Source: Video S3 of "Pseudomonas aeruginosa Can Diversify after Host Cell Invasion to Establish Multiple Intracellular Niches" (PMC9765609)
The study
The authors infect cultured human epithelial cells with P. aeruginosa, kill the bacteria left outside, and use fluorescent reporters and time-lapse imaging to study where bacteria are inside cells, how they respond to antibiotics and what happens to the host cells.

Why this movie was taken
Human corneal epithelial cells (hTCEpi) were infected for 3 h (MOI 10) with strain PAO1F lacking exsA, the transcriptional activator of the type III secretion system. At 3 h, amikacin (200 µg/mL, does not enter host cells) was added alone or with ofloxacin (enters host cells). Six panels. Top, left to right: no ofloxacin, 0.25 (1x MIC), 0.5 (2x) µg/mL; bottom: 1 (4x), 2 (8x), 4 (16x) µg/mL. Green: bacteria expressing arabinose-inducible GFP. Blue: Hoechst, nuclei. Red: propidium iodide, dead host cells (pink/magenta where it overlaps blue). Grey: transmitted light (DIC). Widefield, one image per hour, 4 to 24 h postinfection; no clock printed. Scale bars 20 µm.

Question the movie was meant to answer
How do the intracellular exsA mutant bacteria and their host cells behave over time without ofloxacin and at increasing doses?

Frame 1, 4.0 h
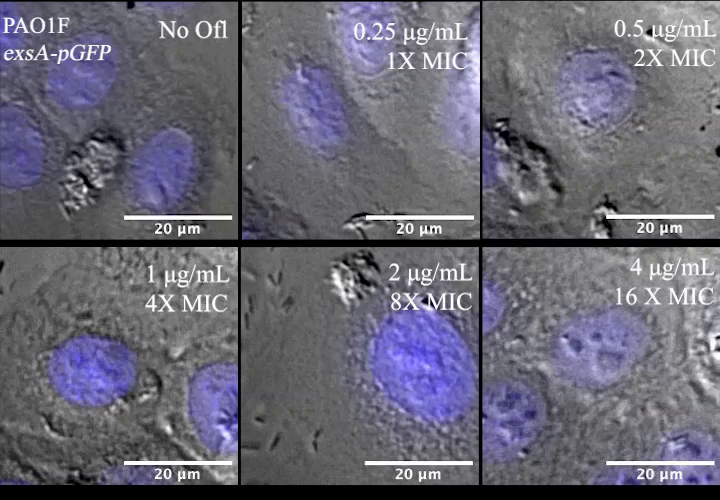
These corneal epithelial cells have been invaded by *P. aeruginosa* that cannot switch on its type III secretion system, because ExsA, the activator of those genes, is missing. In other work, wild-type bacteria use this system and its effectors, notably ExoS, to leave the vacuole and multiply in the cytoplasm, while exsA mutants mostly stay in vacuoles. Amikacin, an aminoglycoside that blocks protein synthesis, kills bacteria outside the cells but spares those within. Ofloxacin, which inhibits DNA gyrase and topoisomerase IV, follows them inside, so the rising dose asks whether the intracellular bacteria can be cleared and whether the host survives.

One hour into treatment, the host cells are intact in all six conditions: their nuclei are oval, evenly Hoechst-stained and free of propidium iodide, so their membranes still exclude the dye. No GFP is visible yet. That does not mean the cells are uninfected, since bacteria must be alive, induced and given time to make and mature GFP before they show. At 8x MIC, rods a few micrometres long lie beside a cell without GFP; they are probably extracellular bacteria already stopped by amikacin, though one image cannot prove they are dead. Any difference between doses has yet to appear.

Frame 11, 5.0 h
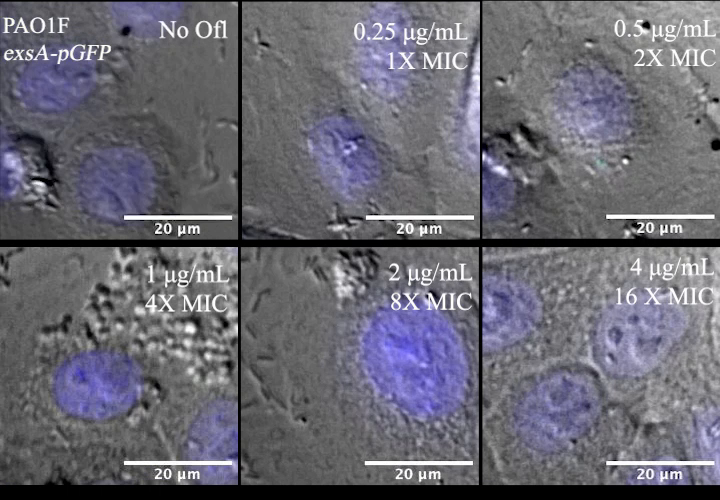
The first GFP-positive bacteria may now be appearing inside a host cell: at 2x MIC, a few faint green specks lie just beside the nucleus of an intact cell. If so, at least some bacteria there could make GFP despite ofloxacin, which blocks DNA gyrase and topoisomerase IV rather than protein synthesis itself; GFP made earlier could also have only now matured. A tight perinuclear spot would fit a vacuole, but widefield imaging cannot show its membrane. The absence of GFP at other doses is not yet a dose effect, with so few cells in view.

The host cells remain alive, excluding propidium iodide everywhere. They are also motile: nuclei have shifted relative to one another without ofloxacin and at 16x MIC. At 4x MIC, coarse round bodies 1–2 µm across now crowd the area beside the nucleus. They could be vacuoles, or the blebbing surface of a neighbour that moved in; hourly imaging cannot distinguish these.

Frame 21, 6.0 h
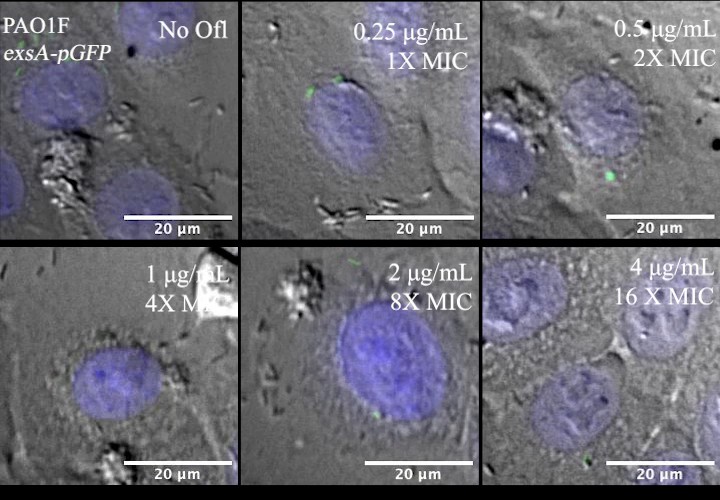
Intracellular bacteria have now switched on GFP at almost every dose, including 16x MIC: small spots lie beside or near the nuclei of intact cells, with faint specks without ofloxacin and a thin rod at 8x. At 2x MIC, the earlier faint specks have given way to one brighter, compact focus, supporting real GFP production. The near-simultaneous onset suggests that arabinose induction and GFP maturation set the timing more than ofloxacin does; in related work with the same mutant, arabinose was added at 3.5 h, once outside bacteria had been killed (PMC10597407). Poisoned gyrase need not stop transcription and translation at once, so GFP does not prove that these bacteria can divide. The compact spots fit vacuoles, but no membrane is resolved.

Rods outside the GFP signal at 1x and 8x stay dark, as expected if amikacin has blocked their protein synthesis.

All host nuclei still exclude propidium iodide. At 4x MIC, where GFP is not evident, the coarse bodies have gone while the nucleus looks unchanged, so they were more likely a neighbour's blebs than vacuoles. A bright, rounded cell body now sits at the edge, probably that neighbour after contracting.

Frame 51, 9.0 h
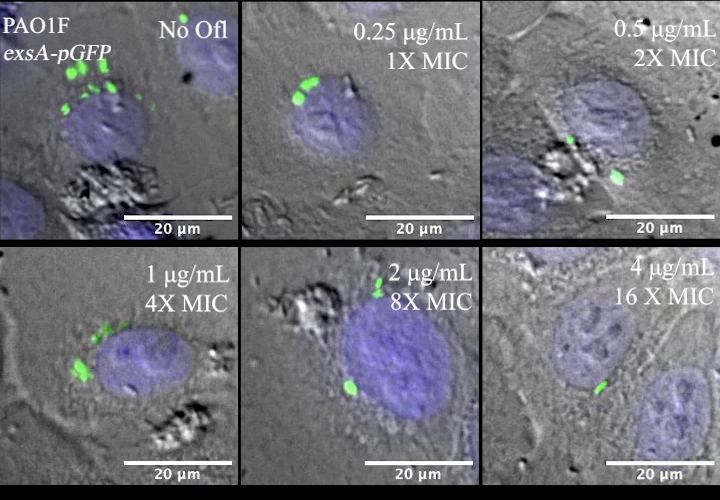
Intracellular bacteria keep making GFP at every ofloxacin dose, including 16x MIC, so the drug has not yet shut down their transcription and translation. The signal brightens hour by hour. At 4x MIC it appears only at 7 h, then builds into two perinuclear clusters, so its absence earlier was a delay rather than clearance. At 1x and 16x MIC the GFP-positive bacteria travel with the moving nucleus, which strengthens the case that they are inside the cell.

Brightening alone does not show division. Without ofloxacin, many foci enlarge where faint specks already lay, which fits growth within vacuoles, but accumulating GFP and widefield blur would also swell a spot. With ofloxacin, a focus at 1x MIC lengthens from about 2.4 to 4 µm between 7 and 9 h. That could be adjoining rods or filamentation, which fluoroquinolones cause in *P. aeruginosa* in culture (PMC10896071).

Host cells are no longer all undisturbed. Without ofloxacin, a GFP-positive neighbour at the edge is rounded and blebbing at 7 h, and by 9 h another neighbour has contracted and its Hoechst staining has become much brighter. All nuclei shown still exclude propidium iodide, so these cells are stressed or dying with their membranes intact, while the followed cells stay spread.

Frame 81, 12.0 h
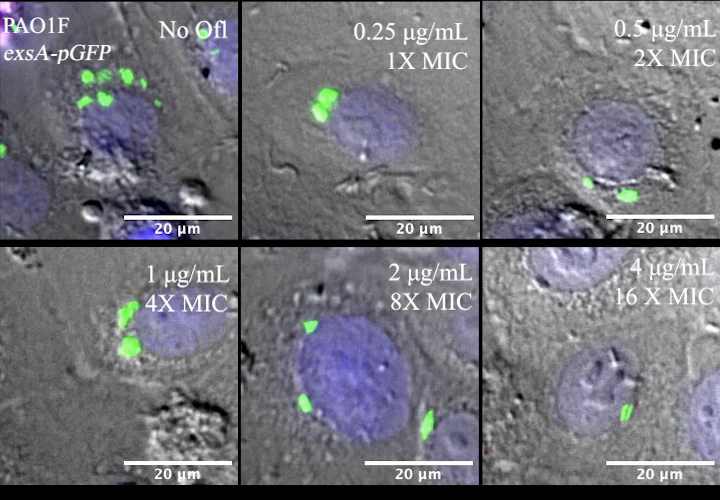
Intracellular bacteria persist at every ofloxacin dose and stay in tight perinuclear groups, as expected if vacuoles still confine them. No followed cell shows bacteria spreading through its cytoplasm. At 2x MIC both foci enlarge and keep beside the moving nucleus. At 4x MIC the clusters brighten and the string of small foci gathers into one group, while at 8x three specks draw together into one focus, probably through host transport or vacuole fusion as much as growth. At 1x MIC the elongated focus rounds up, which argues against a rigid filament and favours several rods packed together.

At 16x MIC the single rod of 9 h has been two parallel rods since 10 h. They could be division products, or a pair turned into view; the signal nearly doubles in area while its length stays near 3.5 µm. At 8x, a neighbour's nucleus comes into view with a tapered bacterium about 6 µm long beside it.

Without ofloxacin, a contracted neighbour whose Hoechst staining brightened through 11 h takes up propidium iodide at 12 h, the first host death seen. GFP-positive specks lie near it, but the cause is unclear. The heavily infected cell beside it, like the followed cells at all doses, still excludes the dye.

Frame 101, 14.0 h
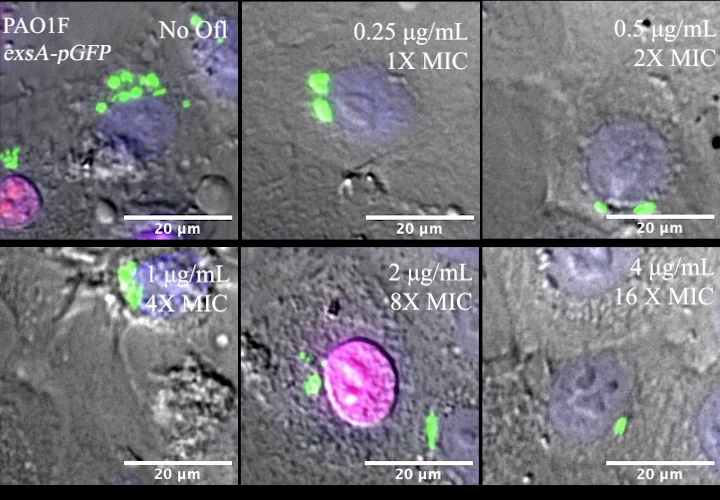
Infected host cells are now dying with and without ofloxacin. At 8x MIC, the followed cell excludes propidium iodide at 13 h but has lost membrane integrity by 14 h, its nucleus shrinking from about 20 to 13 µm wide. The cell stays spread, without obvious blebbing, which fits lytic death. Pyroptosis through caspase-4, which senses LPS, is one candidate: deleting it delays the death of corneal cells carrying exsA mutants (PMC10597407), but nothing here reports it. Only a few bacteria were visible, so death need not require a large load. One focus breaks into faint specks as the cell dies, perhaps from vacuole rupture or amikacin entering. In the living neighbour, the long bacterium grows from about 6 to 7.5 µm since 12 h.

Without ofloxacin, a spread neighbour also dies by 14 h as its single focus becomes a loose cluster, and the neighbour that contracted at 9 h starts to take up dye. The most heavily infected cell survives.

At 4x MIC, the host cell contracts around its bacteria, leaving retraction fibres, but excludes the dye; it could be dying or rounding for mitosis. The 1x foci enlarge and separate, suggesting growth. The 16x bacteria look more like one block, but it is still nearly twice as wide as one rod and notched at one end, so both rods are probably still there.

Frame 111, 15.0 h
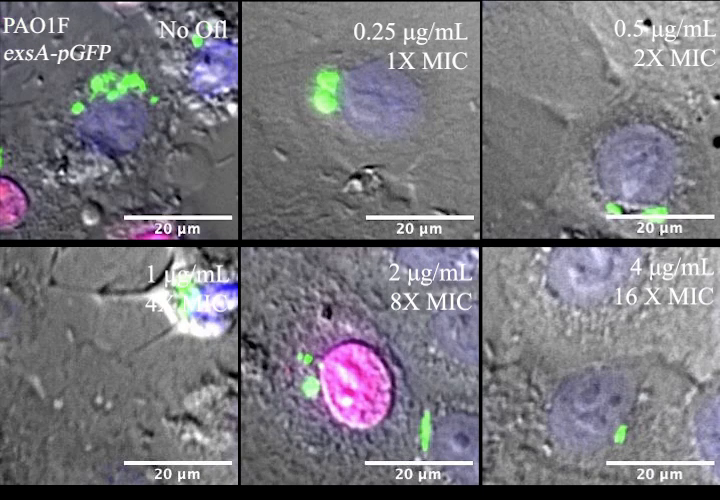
Host cells are contracting before their membranes fail, with and without ofloxacin. At 4x MIC, the infected cell has rounded into a bright, refractile body held by thin retraction fibres, with brighter, more compact Hoechst staining. It has no clear propidium iodide staining, so contraction precedes membrane failure. Chromatin condensation would fit apoptosis, but mitotic rounding remains possible. Its GFP is probably blurred because the bacteria have been lifted out of focus. Without ofloxacin, an infected neighbour does the same within this hour: its nucleus shrinks, its Hoechst staining about doubles and its surface turns refractile, while propidium iodide stays out. The neighbour that contracted at 9 h now stains strongly with the dye, five to six hours later. The most heavily infected cell survives.

At 8x MIC, GFP-positive bacteria remain beside the dead nucleus. Their envelopes still hold GFP, but this stable protein cannot show that they are alive. The long, tapered bacterium in the intact neighbour has stopped lengthening at about 7.5 µm, which fits ofloxacin-induced filamentation or rods lying together.

The 1x foci touch again, yet their combined area keeps rising, from about 26 µm² at 12 h to 45 µm² now. Growth is likely, though brighter GFP and blur add to it. Bacteria at 2x and 16x change little within the hour.

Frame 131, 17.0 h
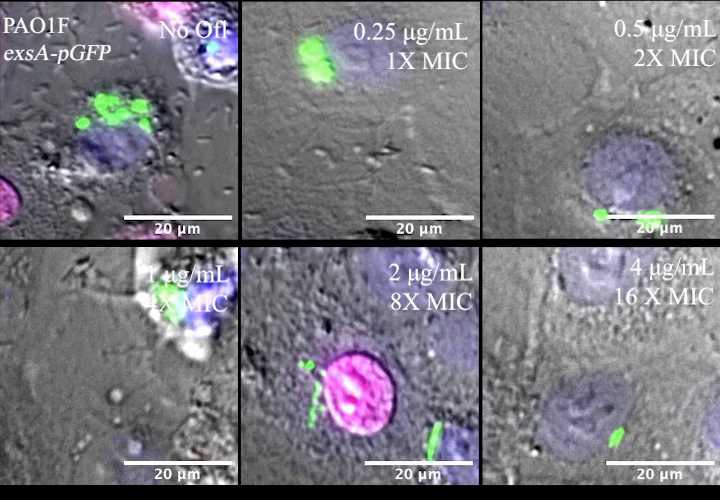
Infected host cells are pulling in before their membranes fail. At 4x MIC, the collapsed cell stays rounded through 17 h and now bears irregular, refractile blebs, but still largely excludes propidium iodide; its bright nucleus shows only a faint pink tint. That persistence, with no sign of division, makes apoptosis likelier than mitosis. Without ofloxacin, the most heavily infected cell retracts between 16 and 17 h among dark rods on the substrate, and its nucleus looks smaller and denser. It still excludes the dye, so this could be early death or movement. The infected neighbour that contracted at 15 h stays rounded and dye-free.

At 8x MIC, the compact focus in the dead cell loosens by 16 h and becomes a thin, beaded string about 8 µm long by 17 h. With host transport presumably stopped, a coiled filament or packed chain may be unfolding from a ruptured vacuole; growth is not required. The neighbour holding the long bacterium starts to change: its nucleus is brighter and sharper-edged at 17 h, as in the other contracting cells. The bacterium itself stays near 7.5–8 µm.

Bacteria remain confined at 1x, 2x and 16x. The 1x cluster still enlarges, and the 16x rods lengthen from about 4 to 5 µm without clearly multiplying, as expected if ofloxacin blocks division before elongation.

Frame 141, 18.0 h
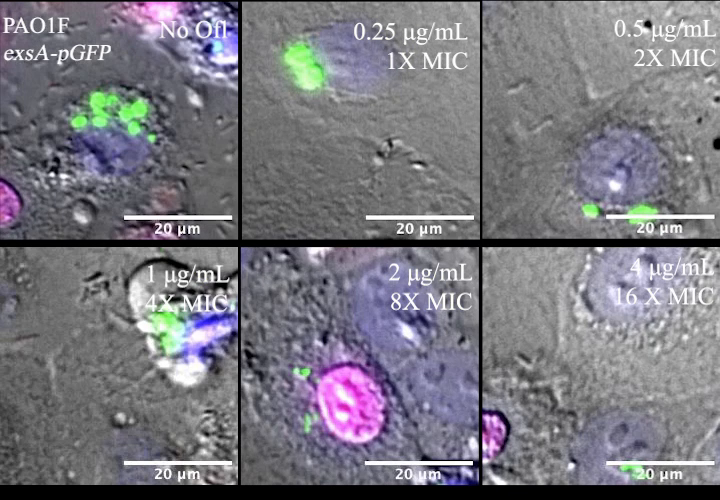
The collapsed host cell at 4x MIC is still dismantling its surface without clear membrane failure: a large, smooth, clear bleb more than 10 µm wide has ballooned from it within the hour. The faint pink tint over its dense nucleus has hardly changed since 15–17 h, so it is not a new entry of propidium iodide and may come from the nucleus's brightness and refractility. Blebbing with the dye still out would fit apoptosis. Its bacteria still hold GFP.

In the dead cell at 8x MIC, most of the beaded string has lost its signal, leaving a segment about 3 µm long, while the nearby pair persists. Bacteria there may be lysing and leaking GFP, perhaps because amikacin can now reach them, but breakup or loss of focus could look similar. The neighbour with the long bacterium has left view; a contracted body with dense Hoechst staining at the edge is probably that cell, so the loss of its GFP is not clearance.

Without ofloxacin, the retracted, heavily infected cell neither collapses nor takes up propidium iodide, weakening the early-death reading. Its bacteria now resolve into separate round foci, as expected for several vacuoles.

At 16x MIC, a propidium iodide-positive nucleus comes into view beside the infected cell, showing no GFP; when it died is unknown.

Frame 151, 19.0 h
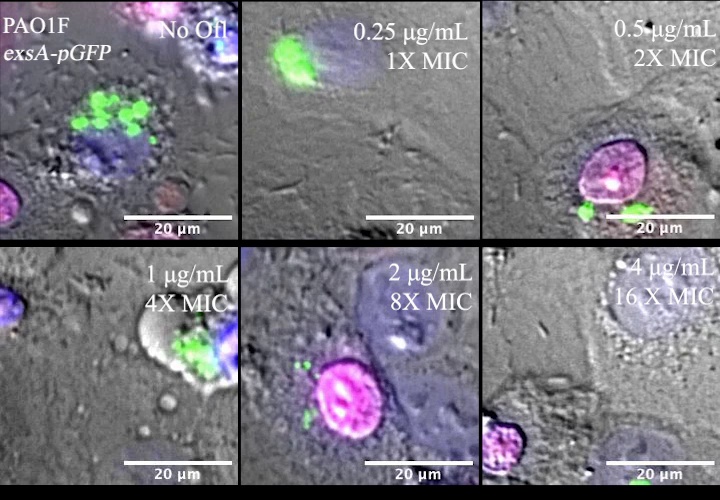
The host cell at 2x MIC loses membrane integrity within this hour. Propidium iodide fills its nucleus, which shrinks from about 16 to 12 µm wide and gains a sharp edge, while faint dye also tints the surrounding cytoplasm, probably bound to RNA. As at 8x MIC, the cell stays spread and dies without prior rounding, which suggests lytic death, though the pathway is not reported. Its two bacterial foci remain compact and GFP-positive, so bacterial spread was not needed for this death.

At 4x MIC, a second cell at the edge begins to die: its nucleus, pale at 18 h, is now condensed, sharp-edged and taking up a first trace of dye. The collapsed cell keeps its large bleb and its bacterial mass, now granular; clear nuclear propidium iodide staining is still lacking.

At 8x MIC, the pair of bacteria in the earlier dead cell shrinks to small specks, while the 3 µm segment is unchanged. That fits GFP loss or lysis of some bacteria after host rupture, although focus could contribute.

Without ofloxacin, the heavily infected cell and its separate foci barely change, so heavy bacterial load alone does not predict when a host dies.

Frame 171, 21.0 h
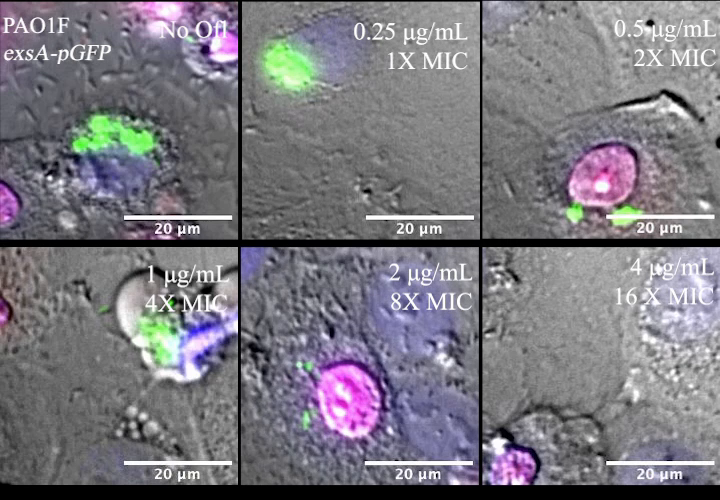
Host cells keep losing membrane integrity one by one. At 4x MIC, the edge cell whose nucleus condensed at 19 h is filled with propidium iodide by 20 h, and the dye tints its still-spread cytoplasm, again suggesting lytic death; no GFP-positive bacteria are visible in the part shown. Without ofloxacin, the infected neighbour that contracted at 15 h turns strongly propidium iodide-positive between 20 and 21 h. About six hours separate its contraction from rupture, so the slow, contraction-first death is not peculiar to ofloxacin-treated cells.

The collapsed 4x cell keeps its bleb and bacterial mass. A small GFP-positive rod appears just outside it at 20 h and lies farther out at 21 h. It may have been released from the dying cell and drifted or swum, though these could be two bacteria. Retained GFP does not show it survived amikacin.

Without ofloxacin, the foci draw together over the intact nucleus, through vacuole crowding, fusion or growth. At 16x, the bacteria leave view as their host moves, so this is not clearance. Bacteria at 2x and 8x barely change, while the blurred 1x cluster looks rounder and keeps enlarging beside a dye-excluding nucleus.

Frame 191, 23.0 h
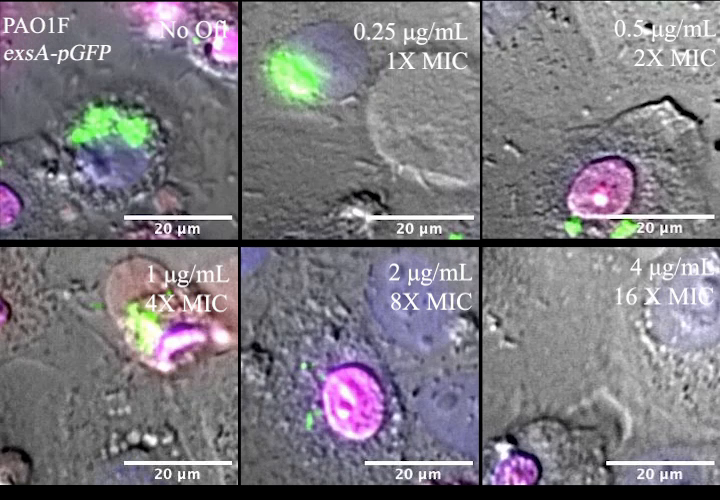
At 4x MIC, the collapsed host cell loses membrane integrity between 22 and 23 h. Propidium iodide now stains its condensed nucleus strongly and tints the large bleb, which has lost its bright refractile rim, as expected when dense cytoplasm leaks out and dye enters. The bleb was only slightly tinted at 21–22 h, so leakage may have begun slowly before this abrupt step. Contraction began by 14 h, so eight to ten hours separate it from rupture. This order fits apoptosis followed by secondary necrosis, unlike the spread cells at 2x and 8x, although no caspase is reported. Its bacteria still hold GFP, but amikacin can now reach them. The small rod outside has barely moved since 21 h, which argues against swimming.

At 2x MIC, the dead cell's cytoplasmic dye fades while its nucleus stays stained, probably as RNA degrades or leaks away; both bacterial foci remain.

Without ofloxacin and at 1x MIC, the infected cells still exclude dye, with bacteria clustered against their nuclei. A smooth, rounded sheet beside the 1x cell since 22 h could be a neighbour's lamella or a collapsing bleb.

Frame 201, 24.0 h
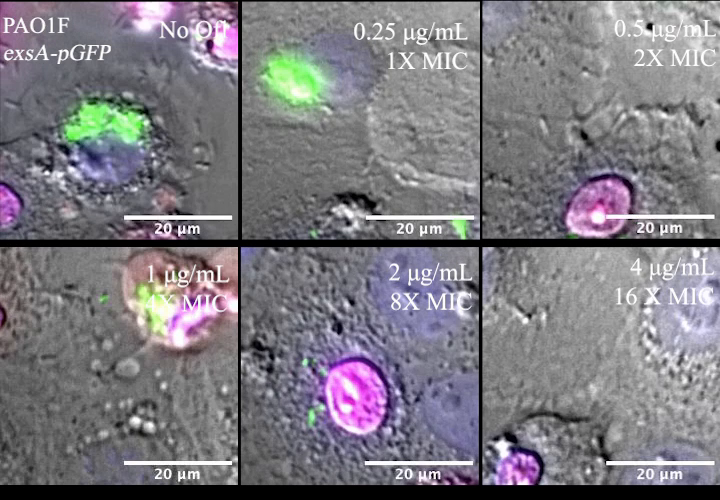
By 24 h the host cells with the largest bacterial clusters are still alive. Without ofloxacin and at 1x MIC, their nuclei exclude propidium iodide while GFP-positive bacteria stay packed beside them, and the 1x cluster, about 12 by 8 µm, is now nearly as large as the one without the drug. Neither cluster has spread through the cytoplasm, which fits lasting vacuolar confinement without type III secretion, although no vacuole membrane is labelled. The sheet beside the 1x cell has flattened and spread, favouring a neighbour's lamella over a collapsing bleb.

The ruptured 4x cell keeps its stained nucleus, bleb and GFP-positive mass. At 8x the small bacterial remnants barely change, so GFP outlasts the host's membrane integrity and cannot show viability. At 2x the foci have mostly left view as the dead cell shifted, so their loss is not clearance.

Across these cells, 1x MIC scarcely restrains bacterial accumulation, while 2x, 8x and 16x cells hold far less; ofloxacin does not prevent host death at any of these higher doses, and death does not track visible load. With few cells per dose, unequal starting loads and none of the 16x bacteria in view, neither a dose response nor clearance is established.

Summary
*P. aeruginosa* lacking ExsA cannot switch on type III secretion. In other work, such mutants stay in vacuoles, often beside the nucleus (PMC3776860, PMC10597407). Amikacin spares bacteria inside host cells, while ofloxacin enters and poisons their gyrase and topoisomerase IV. At 4 h, all visible host nuclei exclude propidium iodide and no GFP shows. By 6–7 h, GFP-positive bacteria appear beside nuclei at every dose, so ofloxacin did not immediately stop gene expression.

Without ofloxacin, scattered foci at 9 h enlarge and crowd into a perinuclear mass by 24 h; at 1x MIC two foci become one cluster nearly as large. Growth in vacuoles probably contributes, though GFP accumulation and blur also enlarge the signal. Bacteria remain few at 8x and 16x, where some lengthen rather than multiply clearly.

Hosts die at different times: a neighbour without ofloxacin at 12 h, the 8x cell by 14 h and the 2x cell by 19 h. The 4x cell contracts from 14 h and ruptures by 23 h. The cells with the largest clusters, without ofloxacin and at 1x, survive to 24 h.

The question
The movie answers partly. Without ofloxacin, bacteria persist and probably multiply in a confined perinuclear group (9, 15, 19 and 24 h). In the matched movie of wild-type bacteria reporting type III secretion, rods instead scatter through the host cell by 6–8 h, which makes the confinement here meaningful. At 1x the cluster grows steadily, from about 15 µm² at 9 h to 45 at 15 h and over 100 at 24 h including blur, so this dose barely restrains it. At 2x the two foci triple in area by 18 h but stay small; 8x and 16x hold few bacteria, consistent with restraint. Yet 4x matches 1x until its host contracts at 14 h, so the trend is uneven. GFP persists at high doses (15 and 19 h), but it cannot show viability, and the 16x bacteria leave view, so clearance is unproven. Ofloxacin does not reliably save hosts: the followed 2x, 4x and 8x cells die, and a dead cell appears at 16x (18 h onward). So few cells, without uninfected controls, cannot establish a dose response.

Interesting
1. Host death does not track visible bacterial load: the 8x cell dies with few bacteria while heavily loaded cells survive. Vacuole damage exposing LPS to caspase-4 may matter more than number; deleting caspase-4 delays death of corneal cells carrying exsA mutants (PMC10597407). The mismatch is clear in these cells; the mechanism here is a guess. Test with galectin-3 reporters, caspase-4 knockout and many tracked cells, including uninfected, drug-treated ones.

2. Cells lose membrane integrity by two routes, both seen with and without ofloxacin. The 2x and 8x cells and a neighbour without drug stay spread and fail within an hour. The 4x cell contracts and blebs eight to ten hours before rupture, and two neighbours without drug contract about five to six hours before theirs (9 to 14–15 h, 15 to 21 h). This suggests lytic death versus apoptosis with secondary necrosis. I am confident of the different sequences, not the pathways. Test with caspase-3 reporters, gasdermin D imaging and inhibitors.

3. Under high ofloxacin some bacteria lengthen without clear division: one at 8x from about 6 to 7.5 µm (12 to 14 h), then no further, and the 16x pair from about 3.5 to 5 µm (12 to 17 h). Drug-induced filamentation is likely, since fluoroquinolones cause it in *P. aeruginosa*, where lengthening does not need RecA (PMC10896071); rods sliding past each other could look similar. Lengthening shows growth, not lasting survival. Confidence is moderate. Test with confocal imaging, membrane dye and regrowth after washout.

